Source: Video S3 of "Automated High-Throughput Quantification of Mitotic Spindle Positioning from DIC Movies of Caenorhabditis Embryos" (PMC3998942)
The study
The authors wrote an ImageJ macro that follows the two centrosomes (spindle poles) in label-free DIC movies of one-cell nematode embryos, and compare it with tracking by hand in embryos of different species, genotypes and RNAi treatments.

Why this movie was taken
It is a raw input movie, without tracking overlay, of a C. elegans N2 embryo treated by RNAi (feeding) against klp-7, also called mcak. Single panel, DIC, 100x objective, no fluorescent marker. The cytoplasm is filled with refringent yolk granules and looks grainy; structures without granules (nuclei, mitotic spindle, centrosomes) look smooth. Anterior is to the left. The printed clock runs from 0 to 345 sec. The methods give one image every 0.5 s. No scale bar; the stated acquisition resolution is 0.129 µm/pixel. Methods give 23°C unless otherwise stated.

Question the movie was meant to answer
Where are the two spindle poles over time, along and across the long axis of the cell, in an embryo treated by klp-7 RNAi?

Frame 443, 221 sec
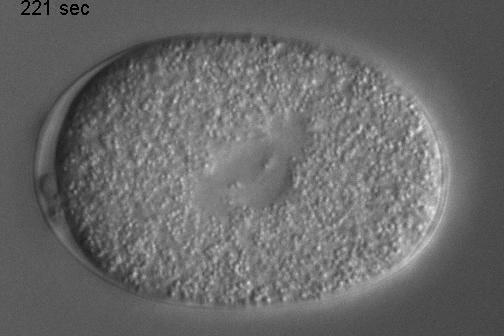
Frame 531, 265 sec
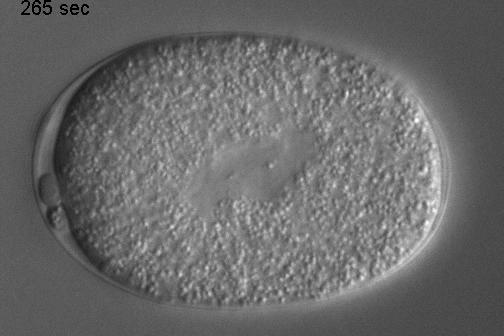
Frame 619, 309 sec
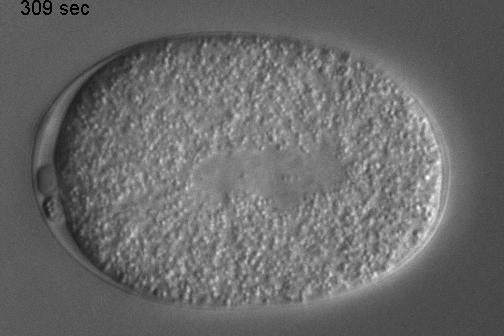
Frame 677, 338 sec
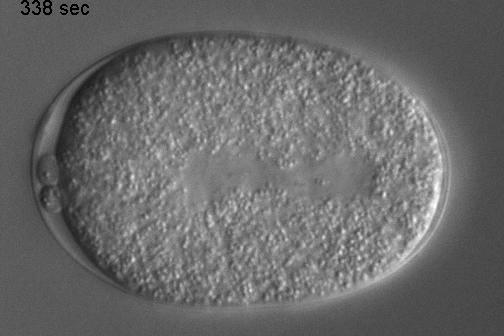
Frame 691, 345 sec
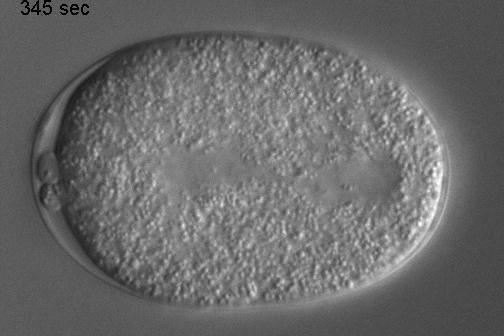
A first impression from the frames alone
The spindle is pulled apart and yolk granules fill the midzone within about 20 s. Seen: the granule-free spindle domain is continuous at 325-335 s, develops a waist by 338 s, and is filled with granules by 345 s while the two clear halves run toward opposite ends. The notes put peak pole speed at up to about 0.7 µm/s, against about 0.24 µm/s in the study's wild-type embryo. Established: klp-7 loss gives excess astral microtubules, a weak midzone and abrupt anaphase (PMC4500558). Inference: the midzone stops holding against outward pulling. DIC cannot show whether excess pulling or midzone weakness comes first, and this is one embryo.

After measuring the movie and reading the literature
Spindle snaps in two without the kinesin KLP-7
In one worm embryo treated to deplete the microtubule-depolymerising motor KLP-7, the clear lane of the dividing cell's spindle necks and parts in about ten seconds and yolk granules fill the gap, which fits an already published "spindle-break" defect.

In a normal one-cell worm embryo the two spindle poles are pulled toward opposite ends of the cell while the midzone between the chromosomes holds them together. In DIC the spindle is a clear lane that yolk granules do not enter. In this klp-7(RNAi) embryo, one of one, that lane fails.

What cannot be tested here comes first. Nothing is labelled, there is no second klp-7 embryo, and pulling was not altered. So breakage of microtubules, and its cause, are inferred.

The observation is real. The lane is continuous and about 2.6-3.7 um wide until 336 s. It then necks to 1.9 um at 338 s, 0.6 um at 341 s and nothing from 342 s, while granule texture there rises from about 0.25 to 0.85 of plain cytoplasm. Elongation rises from 0.09 to 0.68 um/s, with fitted changes at 331.5 s for length and 337.5 s for granule entry. Focus and playback artefacts are unlikely: texture elsewhere is steady, both halves stay sharp, and the authors' output movie, the same embryo at a match of 0.98, carries on with granules between the poles.

One number needs correction. Either end of the clear domain moves at most about 0.46 um/s over 5 s, not 0.7. Total separation reaches 0.87, and the authors' printed distances give 0.61 um/s over 14 s.

By eye, three of three wild-type embryos keep a continuous lane. The measurement is clean only in C. elegans S1, where texture stays at or below about 0.58 at up to 33 um, although the lane narrows to about 0.4 um in some late frames. Only the last four images of the klp-7 movie exceed that range. S5 and S7 have outlier frames that I put down to detection failure without re-measuring.

The best explanation is mechanical breakage of the midzone under outward pulling. A thin surviving bundle hidden among granules is not excluded. The ends accelerate a few seconds before the lane is lost, which suits either strong pulling or a weak midzone.

The source paper plots the jump of the poles in Figure 4D and shows a granular midzone in snapshot 4B-2; I found no text on breakage. The literature does. PMC4500558 describes 'spindle-break' in klp-7(RNAi) and mutant embryos, and PMC4557309 cites midzone rupture after KLP-7 depletion. This is a clear DIC example of a known phenotype. What is left is the short delay before granule entry, measured in one embryo and of modest interest.

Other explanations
1. Passive thinning with a surviving bundle hidden among granules: for, wild-type S1 also thins, to about 0.4 um at its narrowest late frames; against, S1's lane texture does not reach plain cytoplasm and the separation jump is abrupt here. About 6%; DIC cannot exclude a thin bundle.
2. Midzone tilts or leaves focus: against, both halves sharp, texture elsewhere steady, granules persist in S4. About 3%.
3. Splice or playback speed: against, no duplicates, S3 and S4 frames match one to one and S4's clock gives a similar rate. Below 1%.
4. Order of cause within the best reading: (a) excess cortical pulling breaks a near-normal midzone, or (b) the midzone is built weak. PMC4500558 finds more astral and fewer midzone microtubules, and gpr-1/2 RNAi raises midzone microtubules, which favours a part for pulling. Not tested by this movie.

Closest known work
Nearest: PMC4500558 (opened). klp-7(RNAi) and klp-7(tm2143) one-cell embryos show 'spindle-break' or 'spindle-snap': abrupt anaphase, faster centrosome separation, fewer midzone and more astral microtubules. Same gene, stage and event; differs in fluorescent markers and 5 s intervals for scoring. Left as new: only the timing of granule entry in DIC, in one embryo.
PMC4557309 (opened): sudden central-spindle rupture in spd-1 and cyk-4 mutants, suppressed by lowering pulling; cites 'midzone rupture reported following KLP-7/CeMCAK depletion'. Same kind of event; other genes tested.
PMC12621997 (opened): spindle breakage by SPD-1 loss or laser ablation speeds pole separation; KLP-7 drives anaphase A. Related.
PMC10634869 (abstract only): midzone stiffness and KLP-19. Background.

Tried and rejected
Domain detection was noisy in S5 and S7: false speed peaks (1.7 and 2.6 um/s) were discarded, and scattered width-0 and high-texture frames were not re-measured, so these two controls rest mainly on viewing. Overlay positions by colour were noisy; printed distances were read instead. Granule flow near the waist is kept only as weak support because a remote patch also moved. S9 could not serve as a klp-7 repeat.

